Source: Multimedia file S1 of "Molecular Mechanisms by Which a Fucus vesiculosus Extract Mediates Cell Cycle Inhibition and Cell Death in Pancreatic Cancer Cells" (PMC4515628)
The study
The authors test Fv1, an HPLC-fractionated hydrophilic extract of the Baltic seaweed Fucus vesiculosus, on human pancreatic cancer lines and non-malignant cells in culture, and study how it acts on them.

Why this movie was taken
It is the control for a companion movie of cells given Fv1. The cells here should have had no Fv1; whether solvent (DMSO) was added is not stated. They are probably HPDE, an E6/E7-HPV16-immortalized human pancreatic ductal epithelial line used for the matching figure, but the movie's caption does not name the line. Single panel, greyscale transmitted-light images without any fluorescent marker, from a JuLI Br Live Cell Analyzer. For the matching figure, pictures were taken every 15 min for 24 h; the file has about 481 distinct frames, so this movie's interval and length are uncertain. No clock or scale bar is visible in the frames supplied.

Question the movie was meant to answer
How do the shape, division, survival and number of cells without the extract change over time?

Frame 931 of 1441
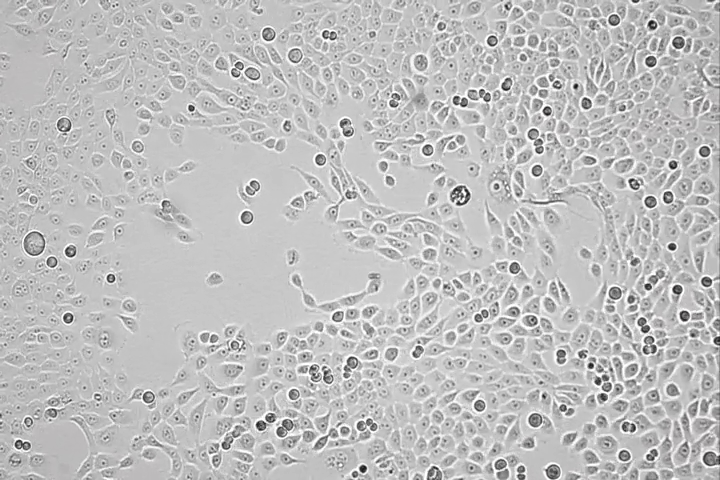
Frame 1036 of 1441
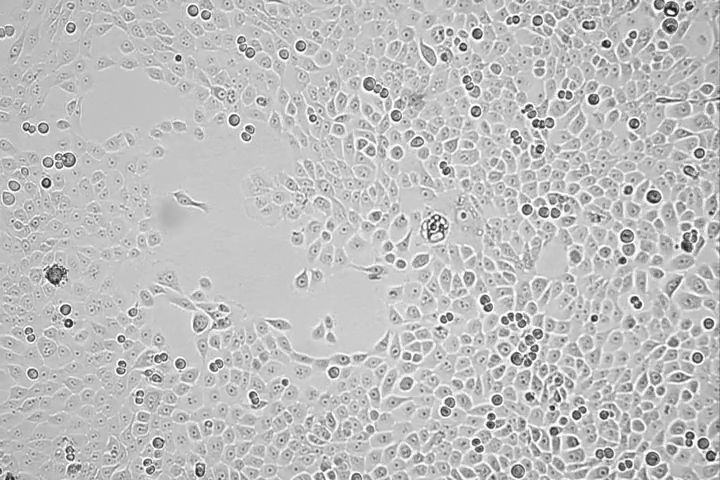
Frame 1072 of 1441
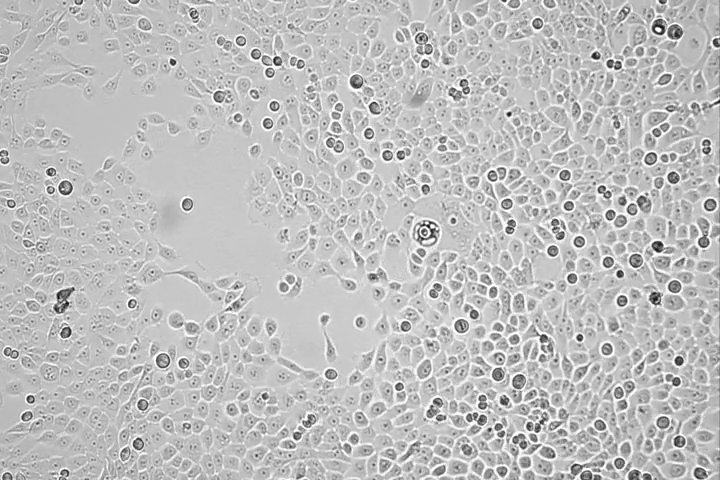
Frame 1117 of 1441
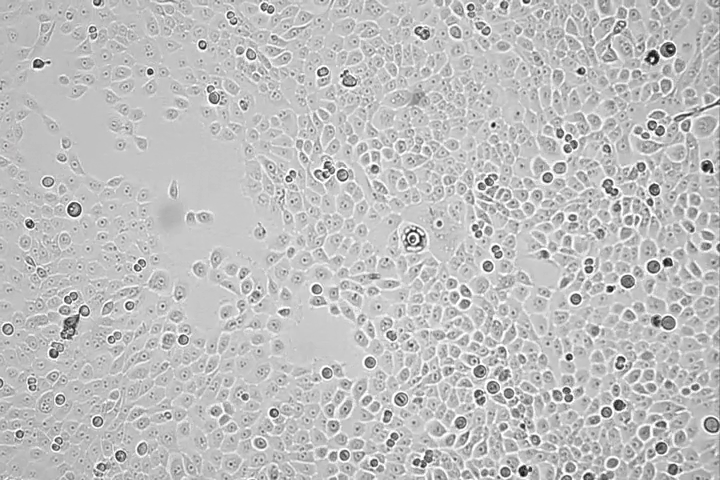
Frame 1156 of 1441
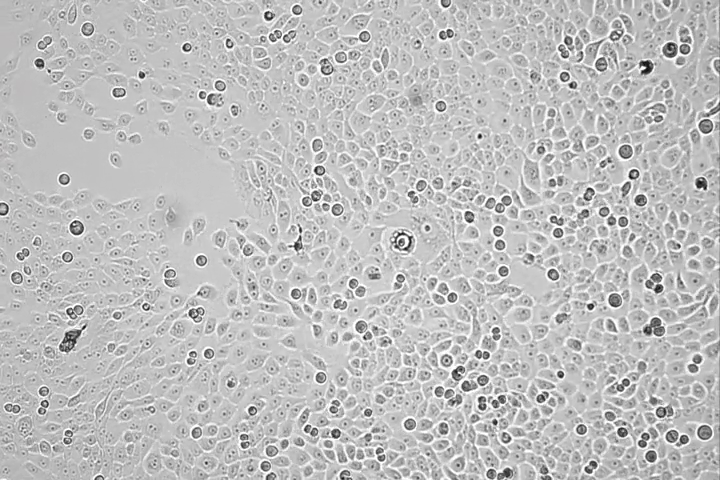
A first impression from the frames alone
The vacuolated cell docks on a giant flat cell and the two travel together to the end. Seen: between about 741 and 906 the gap between the vacuolated cell and the giant's nucleus closes to roughly half. It then stays short and nearly constant while both drift left through a sheet that keeps swapping neighbours. From about 1029 the vacuolated cell seems to sit on or within the giant's smooth cytoplasm. Around 1072 it looks like concentric rings with a round body inside. Inference: stable adhesion, partial engulfment or a nested cell-in-cell structure. A passive neighbour would be expected to part from it in such a mobile sheet. Transmitted light cannot tell lying on top from being inside.

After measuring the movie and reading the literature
Vacuole-filled cell stays beside a giant cell
In a control culture one cell full of vacuoles came up to one very large flat cell and stayed beside it to the end of the movie, but several ordinary neighbours of large cells stayed just as long, and a bright outline between the two speaks for side-by-side contact and not engulfment.

What could not be tested comes first. Transmitted light cannot measure adhesion or prove which cell lies above which; there are no membrane labels or z-stacks, and this is one pair chosen after the fact. The test that could be run for a special bond gave mixed results, mostly against it.

The pairing itself is real. The vacuolated cell and the giant's nucleolus are 137 px apart at the start, pass within 54 px around frames 490-580, separate to 101 px, then close from 89 px (742) to 41 px (907). After that they stay within 41 px and end 26 px apart, both drifting left. No splice, repeat or tracking slip explains this.

Would ordinary neighbours have parted? Often, not always. Of 105 point pairs that began 30-45 px apart, the median ended at 55 px and none was as steady as this pair, though 18 stretched no further in proportion and 31 ended within 40 px. Random pairs are the wrong comparison for a giant, however, because a wide, slow cell steadies whatever borders it. At the same giant, 3 of 7 neighbours stayed, one with the identical spread. At a second large flat cell, 8 of 11 stayed over frames 1117-1441, one more steadily than the vacuolated cell did in that window. The first reader's stated refutation is thus met in good part.

Engulfment by the giant is not supported. A bright rim separates the two in 88 of 89 frames from 1072 to 1336, when the vacuolated cell is polygonal and fits beside the giant. At 988-1060 the rim is clear in only 14 of 25 frames, so brief overlap remains open. The rings lie inside the vacuolated cell, whose large vacuole and eccentric body are visible long before contact. One similar cell is there from the first frame of the Fv1 movie. An inner cell is the likelier reading, but no entry was seen, and the cell's own nucleus or debris in a fluid vacuole remains possible.

The passages and figures I opened in the source paper (Figures 2, 3 and part of 9; supplement text) do not mention it. Entosis with the same appearance is published in adherent tumour lines. What is left is a single example of such a cell keeping company with a giant neighbour, best explained by ordinary contact in a crowding sheet. Two-colour membrane mixing with z-stacks and contact lifetimes for many giants would settle it.

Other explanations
1) Unusually strong or selective adhesion: about 8%. For: 0 of 105. Against: one neighbour of the same giant has the same s.d., one neighbour of the second large cell is steadier, and the pair was chosen after the fact.
2) Vacuolated cell partly on top of the giant: about 6%. For: 14 of 25 frames only show a rim at 988-1060, when the left margin is unreadable; a rim or halo does not by itself exclude overlap. Against: polygonal fit at 1189-1333.
3) Partial engulfment by the giant, or nesting in it: about 3%. For: the ringed look over smooth cytoplasm. Against: the rings are internal to the vacuolated cell, the rim, and no visible deformation of the giant's nucleolar region (by eye). The decisive test, membrane labels with z-stacks, cannot be run here.
4) Tracking, drift or splice artefact: about 1%.
Separate question, the rings: inner cell in a vacuole (about 60%, judged from appearance and a moving inner body) versus a fluid vacuole with the cell's own nucleus or debris (about 40%). No internalisation was seen to begin.

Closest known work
PMC5624876 (opened by passages), nearest: entosis in adherent A431 and MCF7, 1.5-2% of cells; round inner cell in a large vacuole; outer cell flat, then round, then flat. Same: the look of the vacuolated cell and its changes between round and flat. Differs: tumour lines, internalisation shown, no giant neighbour. Left as new: only one pairing of such a cell with a giant flat neighbour.
PMC10669708 (opened by passages): doxorubicin-treated senescent MCF7 engulf neighbours and keep an apparently empty vacuole 12-15 h. Differs: drug-induced, and the enlarged cell is the engulfer.
PMC10907354 (opened by passages): entosis review, including release and division of inner cells in MCF7 and MCF10A.
PMC11542918 (abstract only): giant unilocular vacuole by a macropinocytosis-like process, a rival for the vacuole.
PMC9632905 (abstract only): engulfment by senescent tumour cells.
PMC11378474 (abstract only): crowding and jamming in epithelia, the ordinary setting.
Searches on HPDE entosis and on HPV E6/E7 cell-in-cell returned no matching title.

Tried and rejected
First neighbour tracker gave no output; replaced by a local one (143 surviving, 74 consistent, 65 kept). The first statistics included granule tracks 20, 58 and 62; removing them left the result alike (119 to 105 pairs, still 0 as steady). Giant-to-neighbour control at a second large cell went against a special bond; seeds are nucleoli-like spots, so one cell may give more than one track. The control around the same giant has only 7 neighbours, whose identity is by eye. The rim test cannot tell a junction from a halo, and its 901-985 result is unusable. Engulfment by the giant was rejected as the main reading. Frame interval unknown, so no hours are given; cell line and DMSO status also uncertain.

